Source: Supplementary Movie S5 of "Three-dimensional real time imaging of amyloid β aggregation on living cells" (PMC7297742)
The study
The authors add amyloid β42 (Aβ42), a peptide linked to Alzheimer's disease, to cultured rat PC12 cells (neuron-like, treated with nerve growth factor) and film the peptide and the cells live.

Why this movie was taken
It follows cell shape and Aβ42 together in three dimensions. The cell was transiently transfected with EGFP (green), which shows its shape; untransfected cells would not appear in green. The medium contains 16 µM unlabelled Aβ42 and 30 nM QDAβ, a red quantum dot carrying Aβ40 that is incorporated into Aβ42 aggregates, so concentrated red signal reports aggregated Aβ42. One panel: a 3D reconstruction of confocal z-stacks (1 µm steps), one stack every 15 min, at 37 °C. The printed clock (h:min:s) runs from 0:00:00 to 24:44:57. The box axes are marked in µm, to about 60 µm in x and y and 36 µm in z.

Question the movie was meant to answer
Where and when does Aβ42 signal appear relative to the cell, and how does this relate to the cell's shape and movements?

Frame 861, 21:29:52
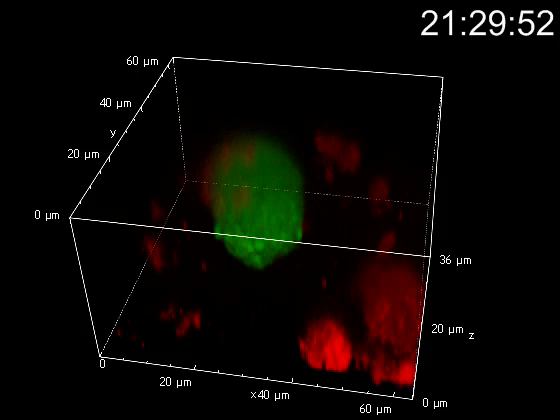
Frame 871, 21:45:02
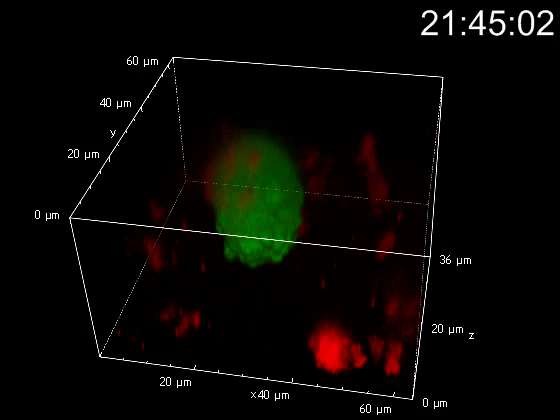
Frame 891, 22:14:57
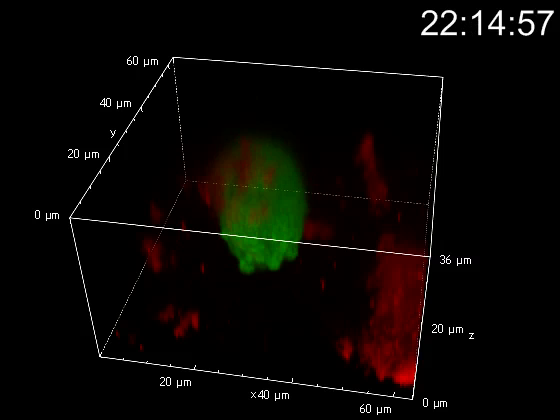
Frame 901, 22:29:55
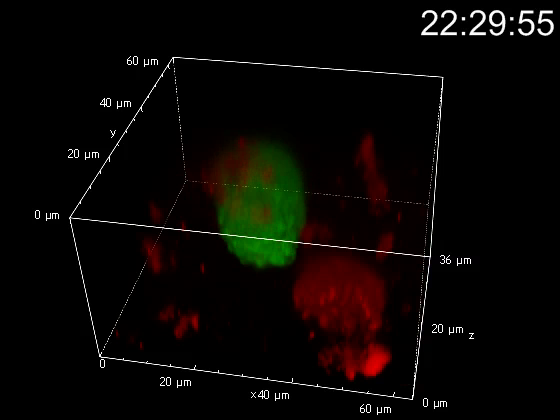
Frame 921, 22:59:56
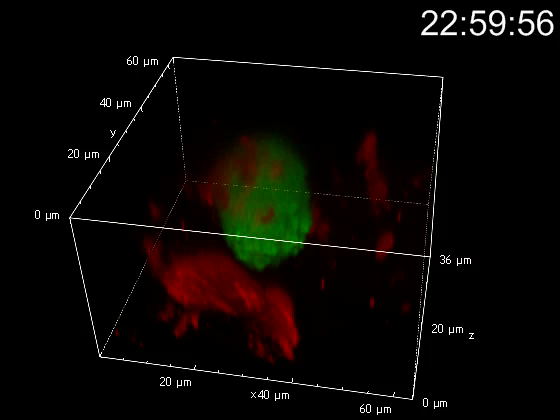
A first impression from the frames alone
The neighbour may collect aggregate into one dense basal clump, an amyloid cap or trailing bundle. Seen: at 21:45 a dense ball lies near a shrunken coated body. By 22:15 the ball is nearly gone while the body has a dense base. At 22:30 the body is a faint, speckled dome about 18 µm wide with one very dense clump at its base, and the clump is not separate by 22:45. Inference: an untransfected cell may sweep bound aggregate to one pole and tow, release and regather it. That would explain why the ball and body sometimes vary together and sometimes oppositely. The cell's identity is unproven because it is known only from QDAβ.

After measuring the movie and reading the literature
Amyloid clump was already there, not gathered
The bright amyloid clump that seems to form when a neighbouring bright ball vanishes had been riding on the same moving body for up to five hours, while the ball, always cut off by the edge of the picture, most likely just went out of view.

The question is whether an Aβ-coated neighbour gathers a free amyloid ball into one basal clump. It looks so in the 3D view: a dense ball at 21:45, almost none at 22:15, then a dome with a dense clump at 22:30. But everything happens at the front corner of the imaged volume, with 15 min between stacks, and it is one body in one experiment.

What cannot be tested comes first. Nothing outside the field is visible, so the ball's fate is unseen. There is no membrane, nuclear or bright-field signal, so a cell under the dome is unproven. No drug was applied here, so no mechanism is tested.

Movie S4, a top projection of the same experiment, tests the gathering itself. The ball is cut by the field edge whenever it is detected and never shows more than 3.3 µm. It had already vanished and returned at 18:15-18:45.

The clump is not new. A hook-shaped bright mark on the body could be followed in all 22 stacks from 17:15 to 22:30. The clump was segmented in 10 of them, always close to the same place: 5.1 ± 0.7 µm to the right of the hook. In the other 12 its expected place was outside or at the very edge of the field. The clump tracks the hook in x (r=0.96, permutation p=0.0001; r=0.89, p=0.006 without the two largest moves), whereas the ball does not significantly (r=0.30, p=0.14). Ball and clump appear together in five stacks before the supposed merger. Between 22:15 and 22:30 hook and clump move about 6 µm together, which carries the clump out of the corner and into prominence.

Some measurements are less tidy. The clump's y offset ranges from +0.5 to -3.2 µm, so it co-travels without being strictly rigid. Its area does not rise when the ball goes, but clipping and saturation make that weak. A merger of the ball out of view, on top of the existing clump, is not excluded.

The clump is low at 22:30, z about 5-11 µm. After 22:45 identities are uncertain, and a detached sheet or husk is a real alternative.

In S3 aggregate builds as a ring with a persistent bright patch; in S7 it forms patches on green cells. Neither shows gathering into one cap. Fig. 4 shows this experiment but not these times; the text does not mention the event. The nearest opened paper finds aggregate anchoring moving endothelial cells.

Verdict: ball, dome and clump are real; the gathering is an artefact of the clipped view. What remains is one travelling patch on one unidentified body. Sweeping, release and regathering are not supported.

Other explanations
1. The ball was swept onto the body and became the clump: about 3%. For: the ball vanishes as the clump becomes conspicuous. Against: 5 stacks show both; offset unchanged before and after; no area gain (weak).
2. The clump pre-existed and the ball also merged with the body out of view at 22:15-22:30: about 10%. For: the body passes over the ball's former position. Against: no positive evidence; not testable here.
3. Ball and body are parts of one sheet joined outside the field: about 10%, can overlap with the best explanation. For: bridging specks at 17:45 and 21:45. Against: hook-ball distance varies by 8 µm.
4. Dead husk or loose aggregate moved by flow or drift: about 20% after 22:45, lower before. For: large jump at 23:00 and loss from the field by 23:30. Against before then: a surrounding plaque stays within about 3 px in the frames checked up to 22:30 (the check at 23:15 failed because the sheet covered it), and the S7 husk is comparatively static.
5. Saturation and perspective add to the impression but cannot create the shared motion of two landmarks seen from above.

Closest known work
Nearest opened: PMC8685982 (passages), same laboratory, QDAβ on endothelial cells: aggregate anchors cells to the plate at bound regions while partly anchored cells keep moving and rupture. Same: a dense patch attached to a moving cell. Differs: there the patch stays on the substrate; here one patch moves with the body.
PMC7297742 (source, opened): same cells and probe, partial coats on cells; no collection or co-transport claim.
PMC2518865 (opened, passages): virus particles dragged along protrusions by actin retrograde flow; only the mechanism class the first reader implies, and no Aβ.
PMC5327471 (search abstract only): Aβ fibril contacts with cell surfaces.
Searches in checks found no direct match. Left as new: nothing established; only a single, possibly cell-borne, travelling patch.

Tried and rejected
Automatic template matching of the hook failed in some frames (20:00 and after 22:30), so segmented positions checked by eye were used. A first offset estimate used 8 chosen stacks and missed 17:30 and 19:30; it was replaced by all 22 stacks and all 10 detections, which lowered the ball's correlation from 0.47 to 0.30 and barely changed the clump's (0.97 to 0.96). Clump area as a measure of mass: rejected because of clipping and saturation. A threshold of 150 on S5 misses dimmer clumps (771, 921), so S5 was used for height only, with an assumed y=0.8 µm. S3: a bright patch stays beside a visible cell while a ring builds up, with no sweeping into one cap. S7: aggregate on the green neighbour is rearranged as patches, not gathered into one.

